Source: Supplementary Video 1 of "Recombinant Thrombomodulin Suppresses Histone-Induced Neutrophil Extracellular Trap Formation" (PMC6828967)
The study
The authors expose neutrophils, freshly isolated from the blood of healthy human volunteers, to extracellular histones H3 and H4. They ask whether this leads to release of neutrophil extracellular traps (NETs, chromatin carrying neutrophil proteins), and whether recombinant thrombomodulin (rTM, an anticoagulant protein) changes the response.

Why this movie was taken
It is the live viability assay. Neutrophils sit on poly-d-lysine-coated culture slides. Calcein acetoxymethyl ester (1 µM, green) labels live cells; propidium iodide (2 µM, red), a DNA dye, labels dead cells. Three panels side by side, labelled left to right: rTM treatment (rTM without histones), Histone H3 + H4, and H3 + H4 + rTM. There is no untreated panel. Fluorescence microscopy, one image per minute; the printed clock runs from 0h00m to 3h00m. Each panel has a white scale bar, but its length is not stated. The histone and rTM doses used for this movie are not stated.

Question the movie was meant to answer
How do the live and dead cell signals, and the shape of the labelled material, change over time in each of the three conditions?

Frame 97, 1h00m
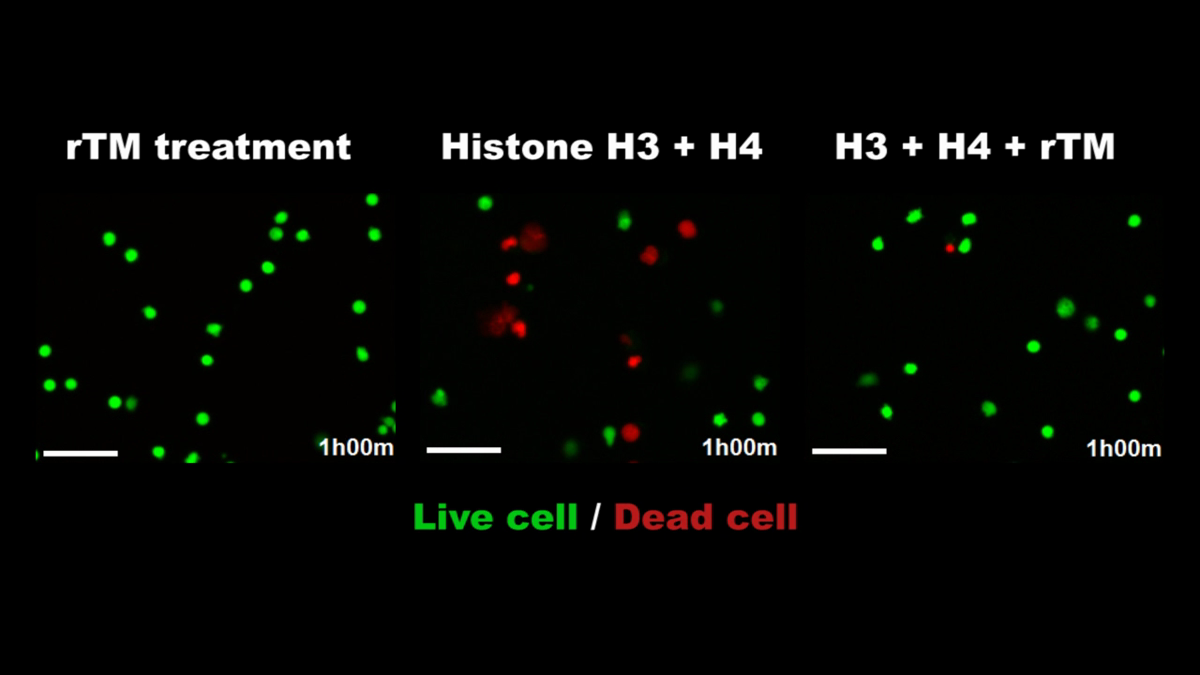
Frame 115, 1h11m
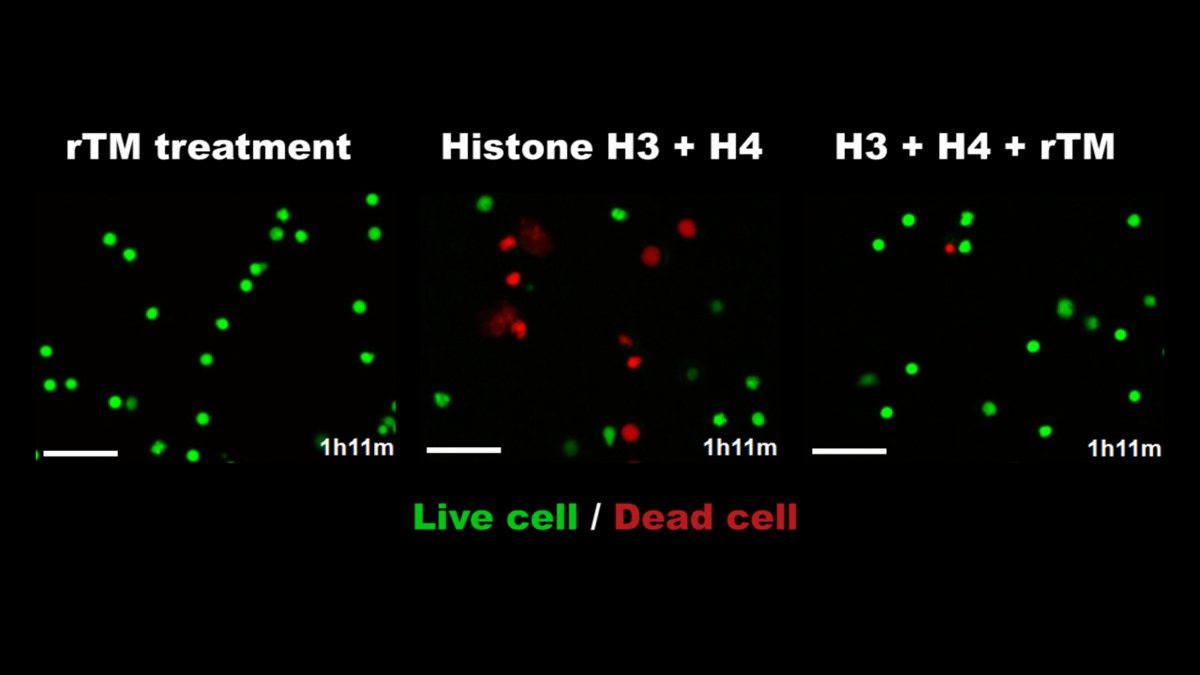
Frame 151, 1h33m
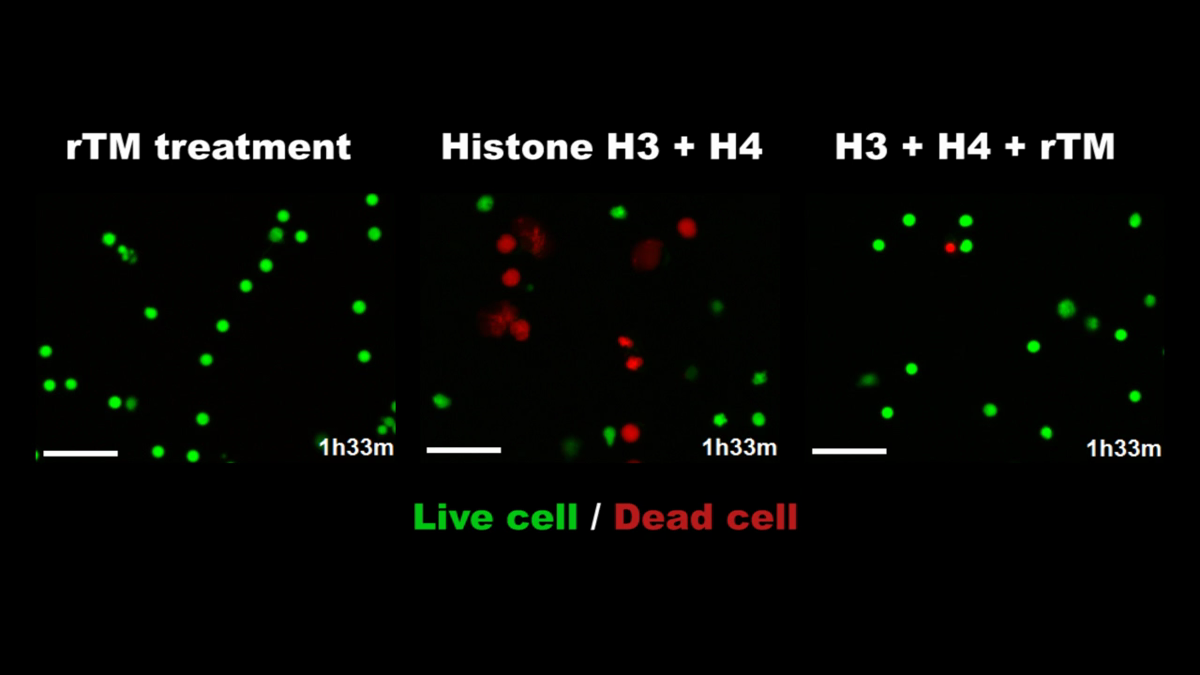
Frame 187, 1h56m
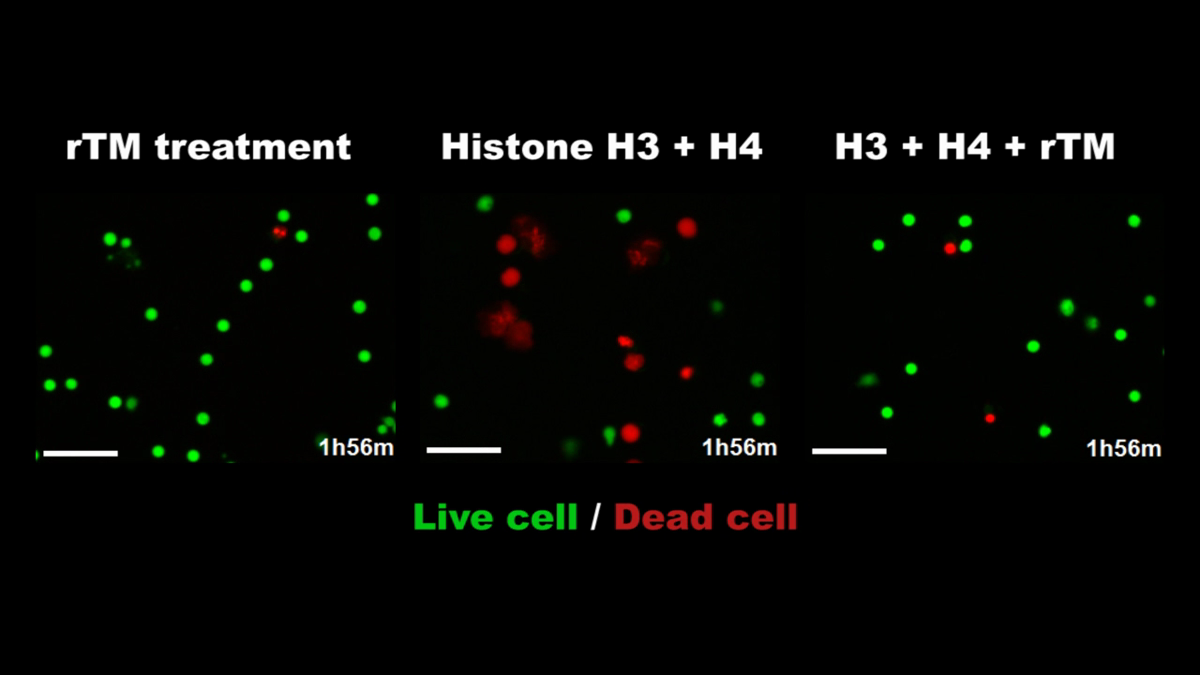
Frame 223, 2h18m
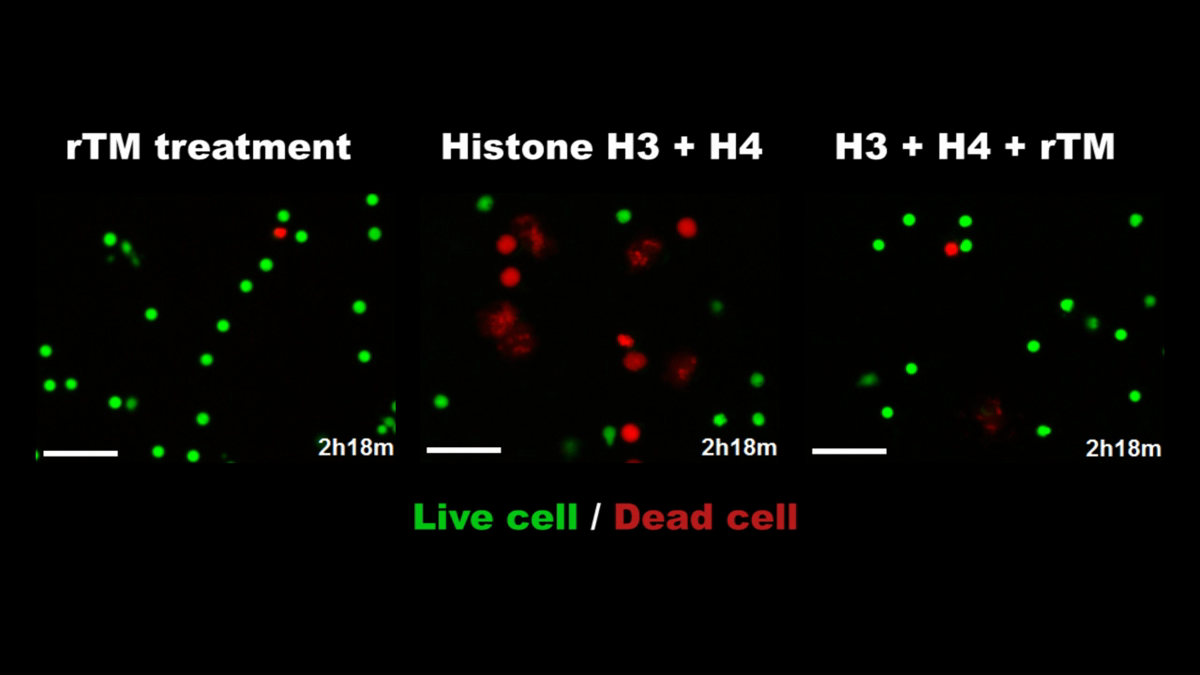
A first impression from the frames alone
Released chromatin first becomes a smooth dim cloud, then re-clumps into bright strands or patches. Frames: three dead nuclei widen into an almost uniform, dim propidium iodide cloud, and within roughly 5-15 minutes the same material sharpens into strands or grains. The upper-left cloud is smooth at 1h00m and stranded by 1h11m. The upper-right one is smooth at 1h26m-1h33m and stranded by 1h42m. The lower-left one is smooth at 2h03m-2h08m and patchy by 2h13m-2h18m. The strands then barely move for an hour or more. The notes call this uneven unfolding, but simple unfolding should make the DNA dimmer and smoother, not sharper. Inference: after a confining layer gives way, chromatin may collapse onto the cationic poly-d-lysine, or be re-condensed by added H3/H4 binding the freed DNA. The settled, strand-like 'NET' shape could then be partly a secondary condensation or adsorption product.

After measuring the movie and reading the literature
Some released neutrophil DNA clouds re-gather into strands
In 3 of 7 human neutrophils whose nuclei burst open in the presence of added histones, the DNA first spread as a dim cloud and then, over about 10 to 20 minutes, bright fixed patches appeared inside it in sudden steps; why this happens is untested.

Cause first: nothing here tests why the strands form. There is no z-stack, no uncharged surface, no labelled histone and no other movie.

Neutrophils killed by histones H3 and H4 show a compact red nucleus that later opens. The question was whether opened DNA re-gathers into strands, or whether strands were always there. Seven nuclei open in the movie, six with histones and one with histones plus rTM. In 3 of 7, pixels that end up as strands brighten by 1.5 to 1.8 fold beyond the gain of an intact dead nucleus; in 2 the rise is small, and in 2 it is absent. The same selection on three intact nuclei gives no change.

The upper-right nucleus is the cleanest. At frame 147 it is nearly uniform. By frame 173 strand pixels have risen from 53 to 86, gaps have fallen from 60 to 36, and total signal is unchanged. The disc beside the lower-left cloud repeats this with weaker gap loss. A third cell at the end of the movie shows the strongest rise, but its total also rises, so dye access may contribute. Patches often appear suddenly: one disc spot goes from 48 to 74 between successive frames. In the named clouds they then barely move.

The reader's third example fails: the upper-left cloud already has a bright bar when called smooth. The rTM-panel cell goes the other way, losing half its signal while dense remnants persist. So some final strands are unmasked remnants, others are gathered later.

Focus is the main optical doubt. Intact nuclei do not sharpen. For the upper-right cloud no blur recreates the smooth stage. For the disc and third cell a small blur does match the early contrast, which weakens the case, but the early pattern does not resemble the late one (correlation near 0.1; for the upper-right cloud it is negative).

Sudden steps and pinning suit attachment to the poly-d-lysine slide; bridging by added histones suits the authors' unshown nuclease-resistance remark. A snapping residual shell also fits.

The paper does not describe this in the passages and figures examined. Compaction of released traps by platelet factor 4 is known, and LL-37 does something similar. What remains new is the stepwise, single-cell time course after histone-induced release. It is a new case of a known kind, from few cells in one compressed movie.

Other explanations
1. Whole-field refocus: rejected. Discs unchanged, events asynchronous. 0.03.
2. Local settling into focus: for the upper-right cloud no blur up to sigma 8 px gives the smooth stage. For the disc and third cell a blur of about 2 px DOES reproduce the early contrast (disc 0.226 against 0.21; third cell 0.203-0.218 against 0.215), which counts against us; but the spatial pattern does not match (correlation 0.07 and about 0.11). A tall cloud sinking onto the glass overlaps with the adhesion model. 0.2.
3. Unmasking of dense remnants as diffuse DNA leaves: best account of the rTM-panel cell, and probably of cell (690,370) and the early upper-left cloud. Not enough for the 3 clear cases. So both processes occur.
4. Dye loading or local dye access: global loading is real. Could contribute to the third cell (total x1.21). Poor fit to the upper-right cloud, where gaps dim at constant total. 0.15.
5. Contraction or snapping of a residual membrane or cytoskeletal shell: not excluded, and also fits sudden steps. 0.2.
6. Video compression: step timing may be sharpened by keyframes, but patterns persist for many frames and discs are flat. 0.05.

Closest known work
Nearest: PMC10721321 (opened by passages): cationic platelet factor 4 makes NETs physically compact and nuclease-resistant (described there as the group's earlier work). Same: a cation compacts released chromatin. Left as new here: the time course in single cells with added H3/H4, in which patches appear stepwise minutes after release and stay pinned. The cation link is our inference.
PMC12918999, preprint (opened by passages): LL-37 condenses DNA within seconds and reduces NET aggregate area; different cation.
PMC6138659 (opened by passages): live neutrophils, entropic chromatin swelling then rupture and release; matches the spreading phase; no later re-gathering in the passages seen.
PMC5529471 (opened by passages): live, expelled DNA diffuses around the cell; stretched NETs come from pipetting. Already shows that NET shape can be secondary, but through handling.
PMC5423591 and PMC8128235 (opened by passages): no matching description found.
PMC6749074 (search listing only): aggregated NETs sequester histones.

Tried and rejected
- A general rule for all opened nuclei: rejected; 3 of 7 clear, 2 weak, 2 against.
- Upper-left cloud as a smooth-then-strand case: rejected; bar present from f88.
- Whole-field refocus: rejected.
- Blurred version of the later strands: rejected for the upper-right cloud by contrast. For the disc and third cell contrast alone cannot reject it (sigma about 2 px matches); pattern mismatch does. My earlier statement that the disc's edge disagreed was wrong: at sigma 2 px its edge also matches (0.187 against 0.18).
- Selection bias from picking late bright pixels: null discs give x0.98-1.04.
- Late brightening as proof of condensation: rejected in part; discs brighten too.
- Strict conservation of signal: holds for the upper-right cloud (x0.98), nearly for the disc (x1.06), fails for (648,366) (x1.21), (690,370) (x0.72), the lower-left cloud (x0.73, uncertain reference) and the rTM-panel cell (x0.51). Another averaging against two discs, one still swelling, gave the upper-right cloud a net loss (gain 7.7k, loss 10.2k) and the upper-left a larger one (6.2k, 12.3k).
- First crops for two clouds were mis-placed and redone.
- Searches 24, 25, 31, 32 found no description of the sequence.

